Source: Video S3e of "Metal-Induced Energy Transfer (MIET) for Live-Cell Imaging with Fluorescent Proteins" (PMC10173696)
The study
The authors test whether MIET, in which a thin gold film shortens fluorescence lifetime depending on distance, can measure the height of fluorescent-protein-labelled structures above the substrate in living cells.

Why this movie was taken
It accompanies a height movie of Dictyostelium discoideum carA-GFP cells and gives the estimated error of the height in each pixel. The cAMP receptor cAR1 in the cell membrane carries GFP. Vegetative cells were washed from growth medium and imaged in phosphate buffer at room temperature on silica-covered gold-coated glass. Single panel: colour gives height error in nm (yellow low, blue high, up to about 75); brightness follows fluorescence intensity. Recording was at 20 Hz, with frames binned to 5 Hz for analysis; pixel size 150 nm. No clock or scale bar is printed.

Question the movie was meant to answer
How large is the height error across the cells, and does it vary with place or time as the cells move?

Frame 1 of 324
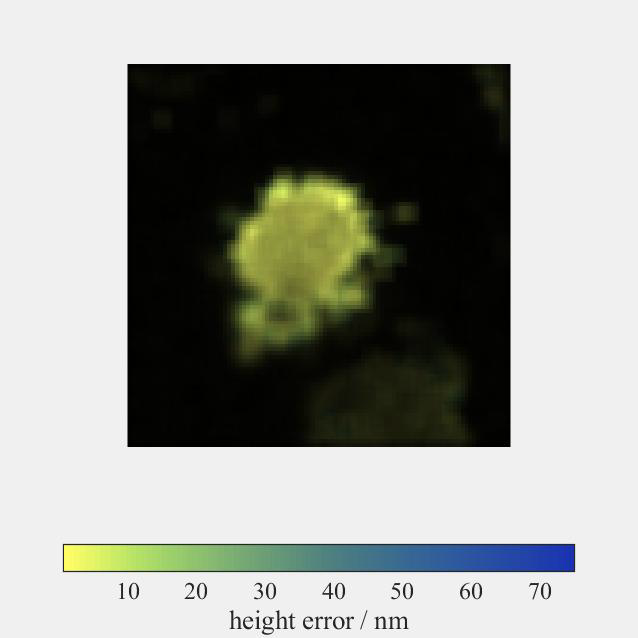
A Dictyostelium amoeba is spread on the silica over gold, its plasma membrane marked by cAR1-GFP. From other work, this cAMP receptor is spread fairly evenly over the surface and mainly serves aggregation after starvation; here it is chiefly a membrane label, because the cell is probably vegetative: the companion height map puts this cell's membrane on average almost 50 nm above the surface, against under 30 nm for the other cell of the study. Such amoebae crawl by pushing out actin-driven pseudopods and contracting with myosin II, while the underside attaches and peels away without classical integrin focal adhesions. Nearby gold drains energy from GFP, shortening its lifetime and dimming it, so lifetime reports membrane height; this map shows how well that height is known as the cell moves.

The central cell has a broad, compact ventral area whose error is low, about 3–4 nm. Its slightly brighter rim probably reflects membrane curving upward, less quenched and stacked in projection; the height map places it about 10 nm above the base. Short protrusions ring the cell, and a lobed extension surrounds a dim pocket, either a gap between folds or membrane held close to the gold. Error rises to about 7–15 nm at thin margins and faint projections, and above 20 nm only in scattered very dim points, where few photons are collected. A neighbouring cell is much dimmer, through less receptor or stronger quenching, yet its error is typically only about 6 nm. One frame cannot give a direction of travel.

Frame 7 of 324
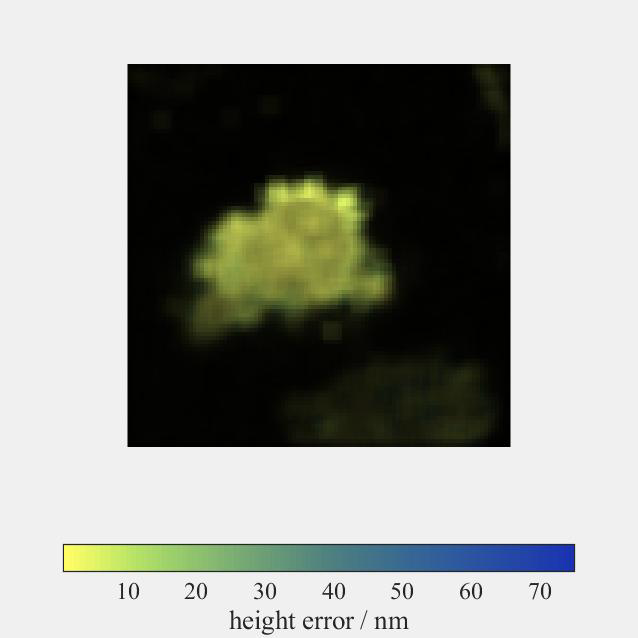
The central amoeba is reworking its underside, trying several protrusions before widening its contact on one flank. The lobed extension from the first frame breaks into separate lobes that shift and withdraw. A new side lobe then appears faintly, brightens and merges with the main footprint, while the knobbly margin opposite the earlier lobes stays put. Actin polymerization could drive such competing pseudopods, with myosin II probably helping to retract the losers, but the lobes gain up to 1.5 µm or more from one frame to the next. If frames are 0.2 s apart, that is over ten times the 0.55 µm/s measured for Dictyostelium pseudopods [PMC7725310], so either these are pressure-driven blebs or the frames are further apart. The widened flank does not yet show that the whole cell is moving that way.

The earlier dim pocket opened into a nearly dark notch as the lobes separated, which favours a gap over tightly held membrane. A small spot stays in place where a lobe withdrew, perhaps the tip of a retraction fibre or shed membrane.

Error stays about 3–4 nm across most of the enlarged footprint and 7–8 nm at its edge. The dim neighbour also spreads, showing scattered patches of higher error, consistent with its few photons.

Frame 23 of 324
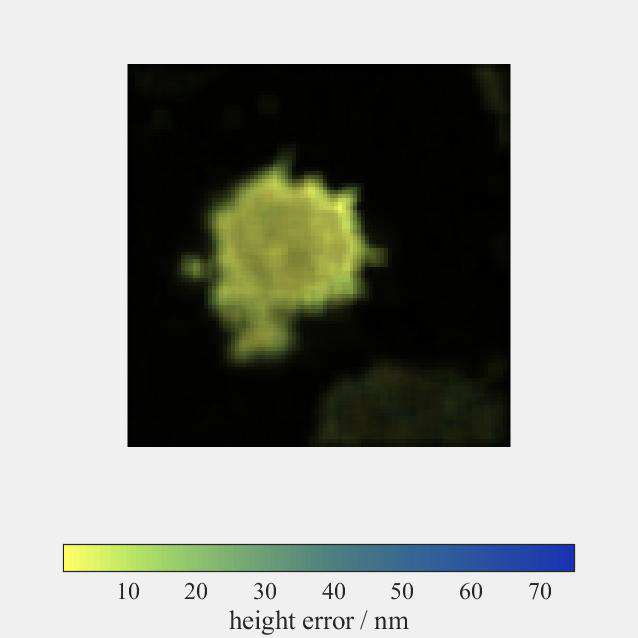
The amoeba is probing rather than travelling: the flank that widened earlier does not hold, and the cell ends on a rounder, broader footprint. That side first shrinks to small lobes, then sends out a succession of short-lived protrusions. The last tapers to a point before withdrawing, leaving a small separate spot. The opposite side stays nearly fixed, probably anchoring the cell.

Several lobes look detached before fading or rejoining, including one rounded lobe well out toward the neighbour. They are probably pseudopod or bleb tips, or folds, linked by membrane above the focal plane. A short bright rod also lies at the neighbour's edge for a few frames; which cell it belongs to is unclear. Late on, the footprint fills in beside the old knobs, and a thin spike and a basal lobe emerge elsewhere. Large lobes still come and go within one or two frames, which keeps blebs in play beside actin-driven pseudopods; without an actin label, this stays open.

The footprint keeps its error of 3–4 nm, while passing lobes and thin tips are less certain. The dim neighbour pulls back its facing edge.

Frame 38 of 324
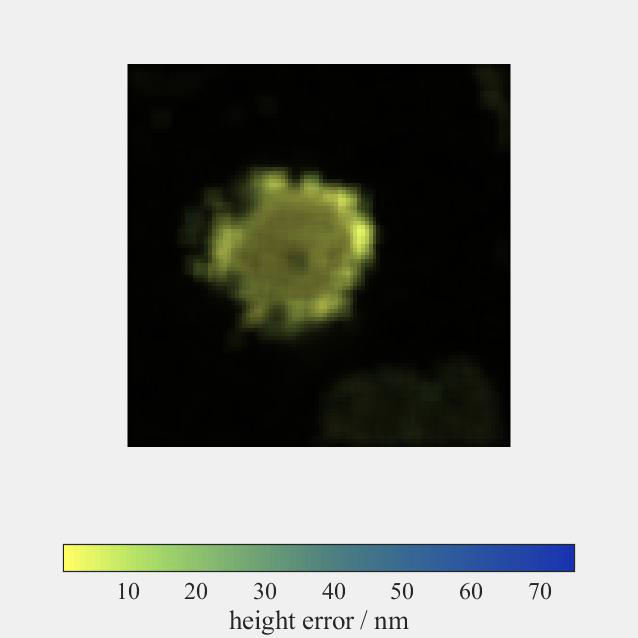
The amoeba is still probing without travelling, now switching between two kinds of protrusion. The basal lobe withdraws, then a thin straight spike shoots out to the neighbour's edge, lengthening by roughly a micrometre between two frames, and is almost gone soon afterwards. It is probably a filopodium, an actin bundle; whether it touched the neighbour is unclear.

The active flank then sends out several fingers separated by gaps, either separate projections or attached strips of a partly lifted sheet. They shorten into a bright lobe and finally faint fragments, while the opposite margin stays nearly in place, supporting its role as an anchor.

The footprint ends looking dimmer inside a brighter rim, but the neighbour dims by the same proportion, so most of this is the display being scaled to the bright rim. A small darker central spot is different: it is about a quarter dimmer than the membrane around it, so it is a local change. The companion height map shows no clear dip there, so fewer labelled membranes above that patch may explain it better than membrane drawn to the gold. Footprint error stays around 3–4 nm, rising at fading fingertips. The neighbour's facing edge is now notched into two lobes.

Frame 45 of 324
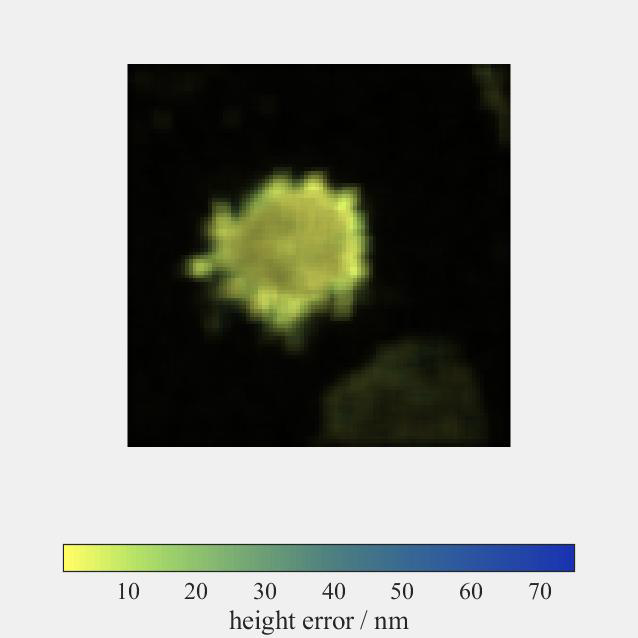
The amoeba shifts its probing toward the side facing its neighbour. Two compact lobes appear there, and a slender finger then extends obliquely alongside the cell, mostly separated from the footprint by a dark gap. As it does, a second, very faint straight process points toward the neighbour for about one frame. The finger soon breaks up into faint patches, and a knobbly margin fills in nearer the body. Actin-driven extension followed by retraction is likely, though a fold settling back onto the surface could look similar. The previously active flank keeps one small knob, perhaps a tip still attached, while the opposite margin shifts little.

The footprint looks brighter again, but so does the neighbour in the same proportion, so this is the display rescaling and says nothing about membrane height. The central dark spot does fade against its surroundings, so it lasted only a few frames.

The neighbour fills its notch and advances a single rounded lobe toward the amoeba, without visible contact. Error stays around 3–4 nm in the footprint and rises in the fading finger.

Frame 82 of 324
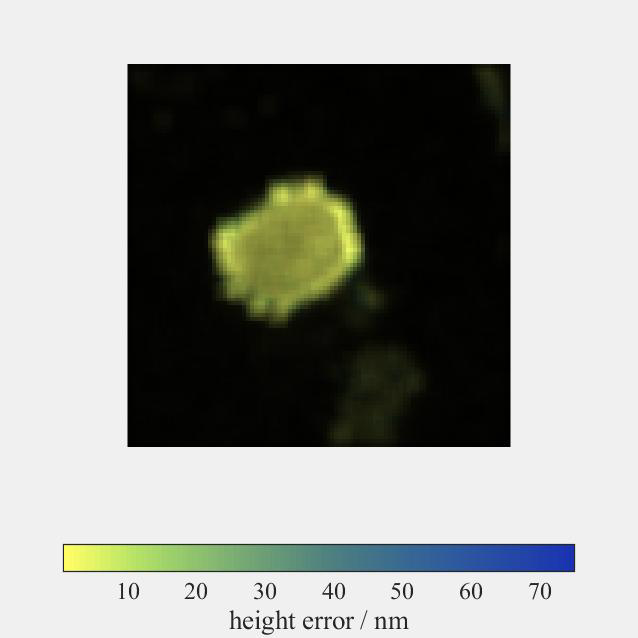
The two cells advance toward each other, meet or nearly meet, then both pull back, the amoeba first. The amoeba pushes a long thin spike and then a broad sheet from the flank facing away, while a lobe grows toward its neighbour and the neighbour spreads up to it. These extensions collapse within about ten frames and the amoeba contracts to a compact footprint, from about 37 to 27 µm², with few protrusions. The neighbour still holds its ground then; a faint strand spans the narrow gap, followed by a small corner lobe and separate spot that mostly fade, perhaps a retraction fibre or filopodium.

Only afterwards does the neighbour lose more than half of its visible footprint, by crawling back or by peeling its underside off the surface. Repulsion after contact could make both withdraw, but the lag fits two independent retractions as well.

The amoeba's rim becomes smoother and more continuous, consistent with membrane curving up around a contracted base, probably aided by cortical myosin II. Its far margin keeps its place, again acting as an anchor. Footprint error stays near 3–4 nm despite these shape changes; the strand and spot are less certain.

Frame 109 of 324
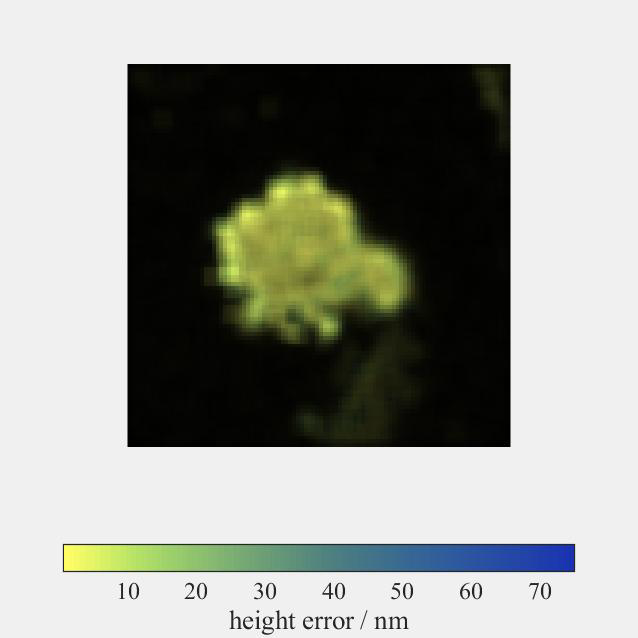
The amoeba leaves its contracted state and starts probing again, ending with its largest lobe beside the approaching neighbour. Small knobs first roughen its base; one grows into a lobe while a straight, filopodium-like spike extends from an adjacent flank and then disappears. The basal lobe narrows and breaks into small knobs as the smooth flank sends out a point, soon followed by a broad rounded lobe nearby. This handover suggests protrusions competing for actin machinery or membrane, though the rounded shape and appearance within two or three frames also allow a pressure-driven bleb.

A small dark spot opens in the underside for a few frames midway, near the upper flank, and closes again, at a different place from the earlier one; a fixed receptor-poor patch is therefore unlikely. The bright rim is lost where the lobe emerges, perhaps because upward-curving membrane unfolds into it. The far margin still holds its place.

The neighbour first shrinks further, then spreads back toward the amoeba. Renewed approach by both cells weakens contact repulsion, at least as a lasting response. Error stays near 3–4 nm in the footprint, rising somewhat at the new lobe's base and between the basal knobs.

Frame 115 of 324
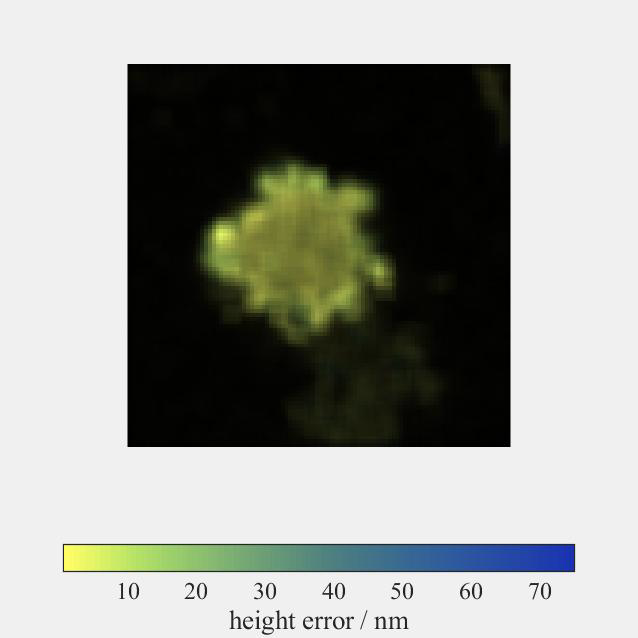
The amoeba abandons its lobe toward the neighbour and redistributes protrusion around its edge, so probing again fails to become travel. The rounded lobe tapers into a point and its tip looks detached, then fades, leaving a short stub near the body. Such a tip is probably the last attached part of a peeling lobe, still linked by membrane above the focal plane.

As it withdraws, a knob grows on the adjacent flank, a point appears beside it and broadens, and the far margin swells into a bright rounded lobe. Competition for actin machinery or membrane fits this handover, as would cortical tension squeezing cytoplasm into blebs. The far margin is therefore not the fixed anchor I proposed, only a slower region that can also protrude.

The neighbour spreads to the amoeba's base, possibly touching it, without clear recoil, further weakening contact repulsion. The footprint looks dimmer mainly because the bright new lobe sets the display. Its error stays around 4 nm, rising in a small basal pocket.

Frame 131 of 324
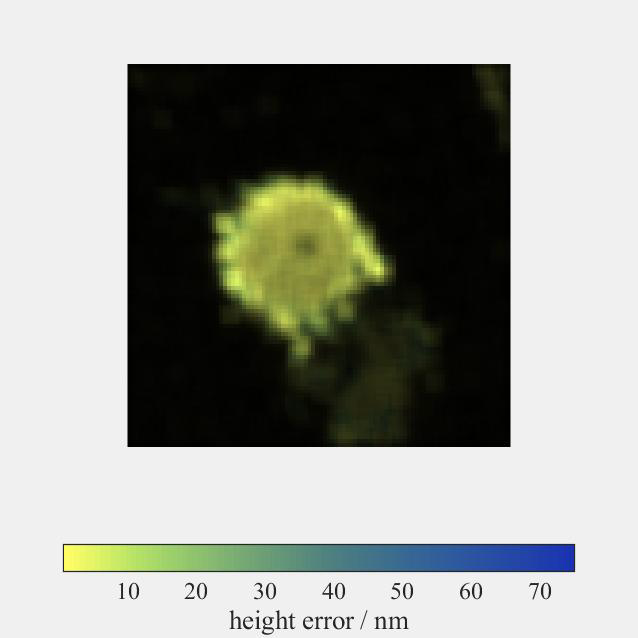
The amoeba keeps passing protrusion around its margin, then draws most of it back into a rounder base, still without travelling. The far-margin lobe breaks into knobs as a thin spike extends and vanishes on another flank. Larger lobes form at the base, one very bright, and withdraw; a blunt basal point and an upper-flank lobe follow and also shrink. The lobe leaves a faint strand, probably a retraction fibre. One pointed corner on the neighbour's side persists throughout, perhaps better attached. As the lobes retract, the bright rim returns, supporting membrane folding upward around a contracting base.

A dark spot about 0.7 µm across reappears in the middle of the underside, roughly a quarter dimmer than the membrane beside it, so it is a local change whatever the display does. The companion height map shows no consistent dip there. Membrane drawn to the gold is thus a weaker explanation than something that removes labelled membrane from the optical section, possibly a contractile vacuole reaching the ventral membrane.

The neighbour extends a thin arm, narrows, then spreads back. Footprint error stays near 3–4 nm, slightly higher among the basal knobs.

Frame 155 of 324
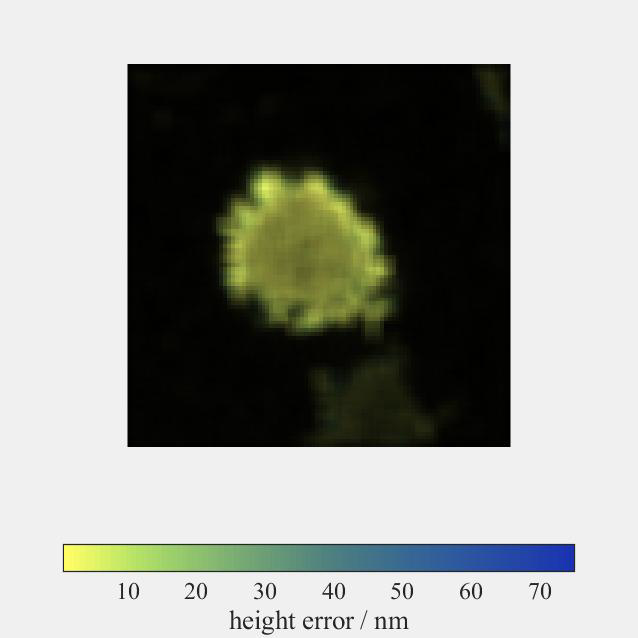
The amoeba makes another failed advance toward its neighbour, then draws back to a base ringed with knobs. A spike first flicks out from the far flank and vanishes. A basal lobe then quickly broadens and lengthens to the neighbour's edge, with one bright side, perhaps folded or raised membrane that is less quenched, while a thin oblique process appears beside it and vanishes. The lobe narrows to a finger and withdraws, probably as its actin disassembles and cortical tension pulls it in, though the footprint as a whole hardly shrinks. The neighbour retreats too, but only after the lobe has gone, opening a clear gap of about 1 µm. Amoeba first, neighbour later is the order seen in the first encounter; this allows contact repulsion, but the earlier approach without recoil keeps it uncertain.

The pointed corner shrinks, later swells again and then subsides, so it is not the firmly attached site I suggested. Small knobs recur around the far margin.

The dark central spot becomes fainter and more diffuse within a few frames, then disappears. That suits a transient vacuole contact better than a lasting receptor-poor patch. Footprint error remains near 3–4 nm, higher in gaps between basal knobs.

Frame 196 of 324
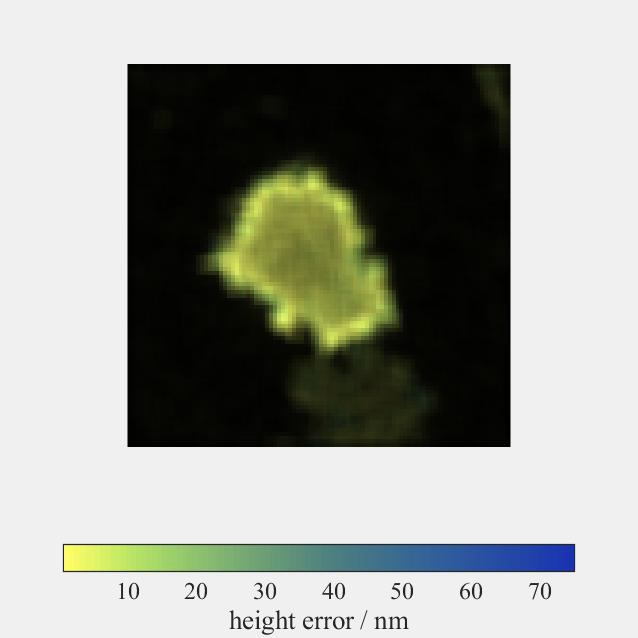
The amoeba rounds up, then reaches toward its neighbour again, first with a narrow process and then with a broader advance. A faint lobe on the side away from the neighbour soon withdraws, leaving a round base ringed with knobs while the neighbour shrinks back. A tapered process then reaches the neighbour's edge through a faint strand as a straight, filopodium-like spike leaves another flank. Both retract, the process to a knob and the spike to a faint spot. The base beside the knob widens into a blunt lobe, so the footprint elongates, probably by actin-driven spreading. The neighbour spreads to meet it, with contact unresolved and no clear recoil, which again argues against lasting repulsion.

The bright rim continues around this advancing lobe, so it does not mark contraction alone, as I suggested; upward-curving membrane could edge either state.

The dark spot returns, about 1 µm across and a third dimmer than its surroundings, and fades again within about eight frames. The companion height map reads about 4 nm lower there at first, a dip probably too small to cause such dimming by quenching alone. A vacuole pressed onto the ventral membrane would both exclude labelled membranes above it and leave the lowest membrane to dominate. Footprint error stays near 3–4 nm, including in the spot, and is higher in the first lobe and some side knobs.

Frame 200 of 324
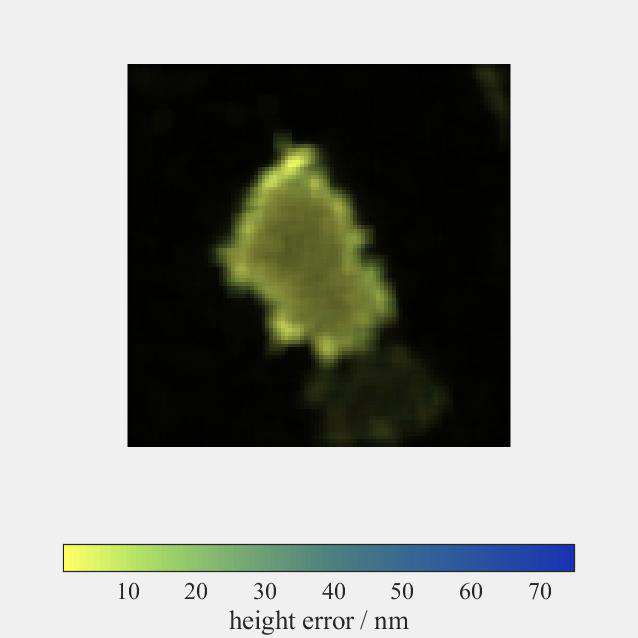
The amoeba now extends at both ends of one axis, so its elongation is still not travel. Its rounded end away from the neighbour narrows to a point over successive frames and pushes outward, finishing with a bright tip and a faint projection beyond it. Meanwhile the lobe facing the neighbour holds its position, so the footprint reaches nearly 40 µm². New actin assembly at the tip is the likely driver, perhaps with cortical tension narrowing that end, though neither is labelled. Because the opposite lobe does not retract, the two ends are probably not yet organised as a stable front and rear.

The footprint, the rim around the neighbour-facing lobe and the neighbour all look dimmer together, mainly because the bright new tip sets the display; only a small part of the footprint's dimming could be real.

The neighbour shifts slightly sideways without clear recoil; contact remains unresolved. Footprint error stays near 4 nm, rising at the faint tip and along the knobbed flank.

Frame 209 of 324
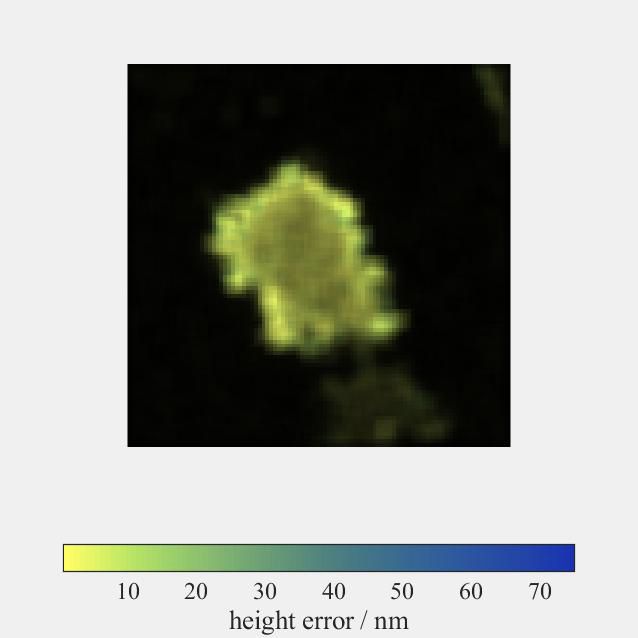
The amoeba gives up its two-ended elongation and shifts protrusion to its flanks, so that axis was only a passing state. The tip away from the neighbour loses its bright cap and draws in to a blunt point as one side flank swells into a broad, bright lobe. This handover again suits local actin assembly competing between sites, though cortical tension pushing cytoplasm sideways would look similar.

The knob nearest the neighbour also withdraws, flattening the base. The opposite flank breaks into knobs separated by clefts, and late on a short finger juts from its basal corner. The neighbour begins to pull back its facing edge, opening a narrow gap with only faint material in it. The amoeba's footprint meanwhile keeps its full area of about 40 µm², so this is protrusion moved around its margin, not withdrawal by both cells.

The edge looks brighter and more knobbly, but the footprint and neighbour brighten with it as the bright tip vanishes, so it gives no independent sign of membrane folding. Footprint error stays near 4 nm and reaches roughly 10–15 nm in a cleft between the flank knobs, then in a small basal pocket.

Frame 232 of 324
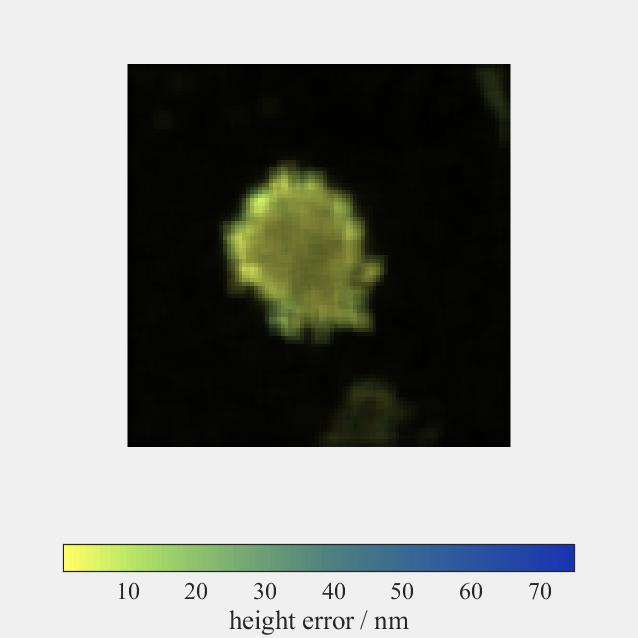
The amoeba pulls in its lobes and rounds up again, shrinking from about 40 to 30 µm² toward the compact, knob-ringed base it has adopted after earlier failed advances. The broad flank lobe shrinks early into a knobbly edge, and the finger at the basal corner fades. Cortical myosin II tension, with actin disassembling in the lobes, is the likely cause, though neither is labelled. The bright rim becomes nearly continuous around the rounded part, then patchier, as expected if membrane folds or curves upward there and then partly relaxes.

Retraction is uneven: the neighbour-facing side keeps a short, blunt extension that repeatedly forms small fingers and a brief bright corner, while one small side knob persists, perhaps a site still attached.

The neighbour narrows and retreats over the same frames, to roughly two thirds of its area, and goes on after a gap of up to 2 µm has opened. Here both cells do shrink together, but the neighbour's withdrawal does not need continuing contact; an independent retraction, a delayed response or a shared stress all remain possible. Footprint error stays near 4 nm, reaching roughly 10–20 nm in the dimming basal knobs.

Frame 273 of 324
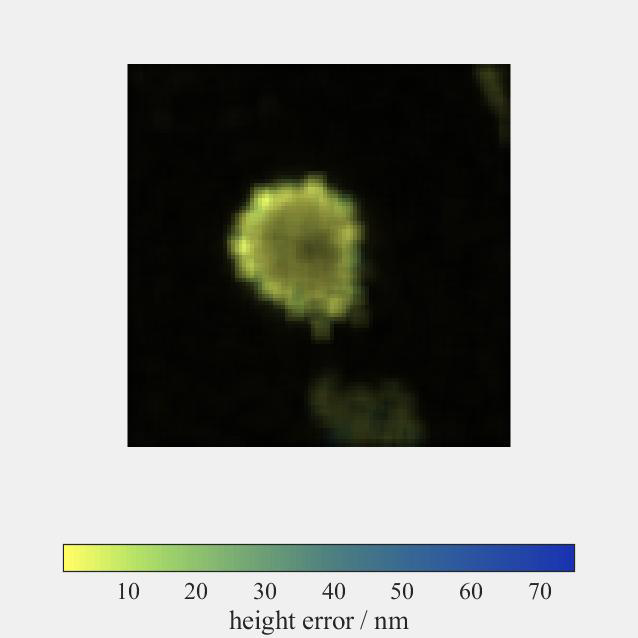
The amoeba keeps contracting into a smaller, rounder base, from about 30 to 25 µm², and sends out no new large protrusion. Its neighbour-facing fingers shorten and drop out one by one until a single stub and a faint remnant are left. The side knob that I thought might still be attached also fades gradually, so any hold there was temporary. Cortical myosin II tension with slow peeling of the last attached tips would explain this, though neither is labelled. The bright rim is nearly continuous again; the companion height map puts it about 9 nm above the base, consistent with membrane curving up around it.

The dark spot returns off-centre and deepens gradually against the rest of the underside, so this is a local change, and one that lasts far longer than the earlier spots. A filling contractile vacuole pressing on the ventral membrane is possible. The height map shows at most a dip of about 2 nm, too little for membrane approaching the gold to be the main cause.

The neighbour spreads sideways, then pushes a lobe toward the amoeba without reaching it, so its retreat was again short-lived. Footprint error stays near 4 nm, including in the spot, and is higher along the fading fingers.

